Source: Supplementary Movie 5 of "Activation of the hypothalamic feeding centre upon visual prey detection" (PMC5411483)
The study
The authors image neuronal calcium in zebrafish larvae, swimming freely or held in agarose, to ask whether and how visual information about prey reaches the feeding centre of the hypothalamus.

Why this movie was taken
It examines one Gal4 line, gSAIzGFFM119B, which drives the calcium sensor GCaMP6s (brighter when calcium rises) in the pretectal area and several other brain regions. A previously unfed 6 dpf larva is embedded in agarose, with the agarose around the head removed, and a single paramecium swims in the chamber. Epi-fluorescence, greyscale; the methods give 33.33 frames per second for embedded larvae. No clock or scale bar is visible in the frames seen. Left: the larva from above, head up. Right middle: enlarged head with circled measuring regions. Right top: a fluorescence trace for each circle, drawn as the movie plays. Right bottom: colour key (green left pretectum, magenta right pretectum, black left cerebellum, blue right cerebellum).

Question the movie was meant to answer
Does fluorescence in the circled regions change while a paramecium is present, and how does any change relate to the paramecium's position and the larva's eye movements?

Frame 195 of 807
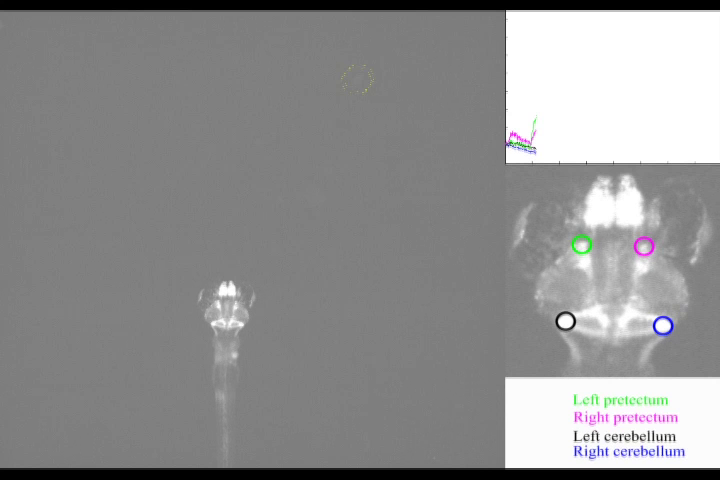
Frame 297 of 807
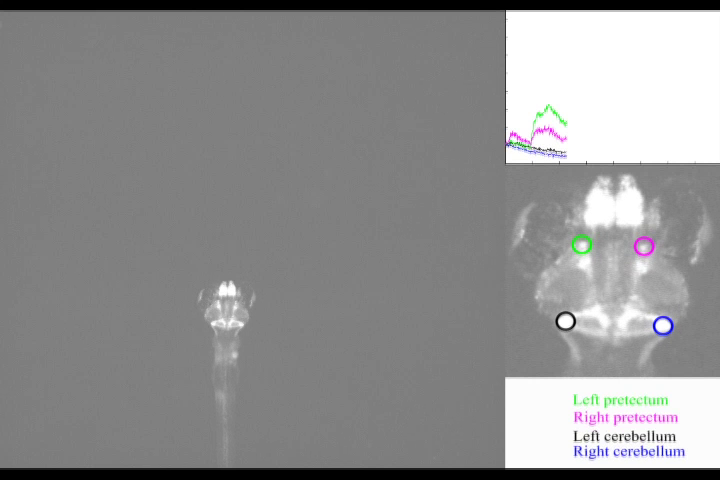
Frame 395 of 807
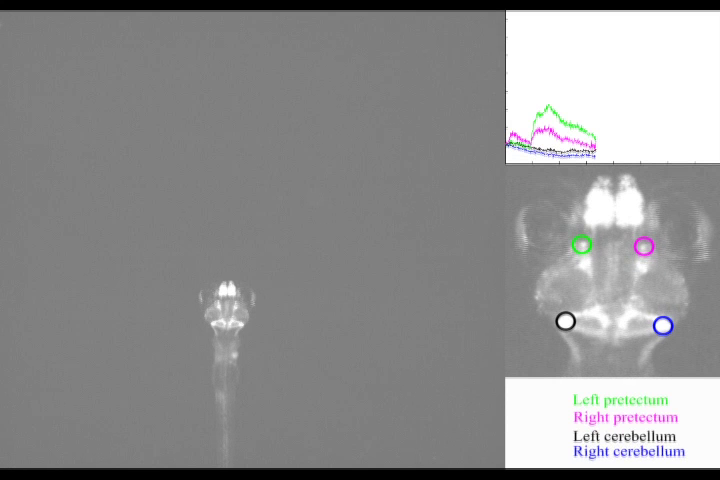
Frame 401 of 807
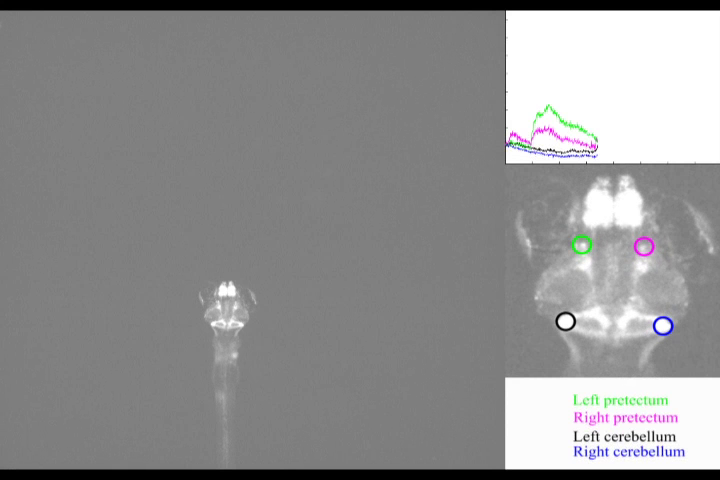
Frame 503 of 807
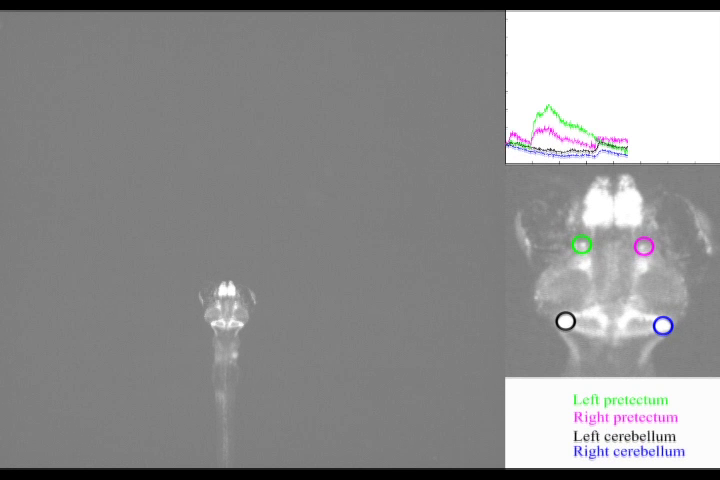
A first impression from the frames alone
Two large bilateral pretectal rises with frontal prey and no eye convergence, saccade or cerebellar rise. Seen: both pretectal traces climb from about 176 and again from about 623 while the ring is ahead of the larva. The eyes hold a conjugate position, the head is still and both cerebellar traces keep sinking. The falling cerebellar traces argue against lamp change or movement. Inference: this is a visual prey-related signal that can occur without a visible hunting command. It could also carry a sub-threshold decision signal, which one larva cannot exclude.

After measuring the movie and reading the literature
Pretectum responds to prey without eye convergence
In two of two passes of a paramecium in front of one restrained larval zebrafish, a prey-sensitive brain area brightened on both sides while the eyes did not visibly turn inward to hunt, which is what the authors made the movie to show.

In one restrained larva, prey-sensitive cells of the pretectum brightened on both sides in 2 of 2 passes of a paramecium ahead of it, without a visible inward turn of the eyes. The observation is real, and it is what the authors made the movie to show. I had no prey-free recording and no set of larvae to compare, so cause rests on timing and on the paper.

The left pretectum gains about 22 grey levels each time (23 and 31 baseline SD), the right 7 and 16. The first rise starts at 177-183, with prey 27 degrees to the right. The second starts gently at about 603-609, earlier than the reader wrote, as prey crosses from right to left. Each eye turns by 1 degree or less. Image drift is 0.1-0.2 pixel and background is constant.

Some measurements cut the other way. The slow eye rotations, though tiny, have opposite signs in the two eyes, as in convergence; drift of 1.5 degrees without any rise shows this is within drift. A small right-only rise occurs early, with prey behind left, and a late right bump appears with the ring out of view. A spot behind the left circle also brightens, so the active tissue extends past the circle or blurs into it. A small eye event at 579 precedes the second rise and the cerebellum steps up slightly there; the similar 773 event brings almost no pretectal rise. The large conjugate saccade at 395-399 brings no large rise in circle pixels, although the drawn right trace jumps.

In Movie 4, the converging counterpart, both pretectal traces start up before the eyes move, and the cerebellum follows the movement. Movies 9 and 6 show bilateral rises to prey and to a spot, but I did not measure eyes there.

I infer a visual prey signal that does not need overt convergence. Whether it also carries a covert decision component is untested. The source states the finding in Results and Discussion, maps it in Fig 2d and Supplementary Fig 8, controls it with EGFP and ablates the cells. Later papers separated prey-responsive from hunting-initiation pretectal neurons (PMC6783268) and compared transients with and without convergence (PMC7561350). Nothing new remains beyond frame-level numbers.

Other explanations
1. Sub-threshold decision or motor-preparation component in addition, about 20%. For: paper says signals are often larger with convergence. Against: nothing here separates it.
2. Small hidden convergence, about 5%. For: opposite-signed slow rotation of about 1 deg in both events. Against: same size as rise-free drift; Movie 4's convergence is plain by eye.
3. Eye-movement signal, under 5%. For: the 579 event precedes rise 2 by about 24 frames. Against: none precedes rise 1; the large 395 saccade has no large rise; the 773 event gives only +1.8 (left).
4. Lamp, motion or focus artefact, under 3%: still image, constant background, no rise in tectum. EGFP controls in the paper are flat before convergence (Supp Fig 7), though in free-swimming fish.
5. Spontaneous activity, about 5%. For: late right bump with ring out of view. Against: no comparable rise over 229-505.

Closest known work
Nearest: PMC5411483 (source, opened): same claim, same movie; nothing new is left except frame-level numbers.
PMC6783268 (opened by passages): pretectal prey-responsive clusters active in non-response trials with little convergence activity, separate from hunting-initiation neurons; different line.
PMC7561350 (opened by passages): compares pretectal transients with and without eye convergence, mainly for forebrain activity, in prey-experienced and naive fish; NeuroD:GCaMP6f.
PMC4281881 (opened by passages): AF7 retinal axons respond to prey-sized dots and paramecia; afferents, not 119B cells.

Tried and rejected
Lamp, drift and general brightening (rejected). Convergence above about 1 deg at the onsets (rejected). Saccade-driven rise (the 395 saccade precedes no large rise). Cerebellar inset pixels (unusable, saturated or nearly so). My Movie 6 circles changed little (11.5 to 14 grey levels), a weak test; the frames and Fig 2f were used. Movie 4 left-eye angle (fit correlation about 0.7, not used as a number).

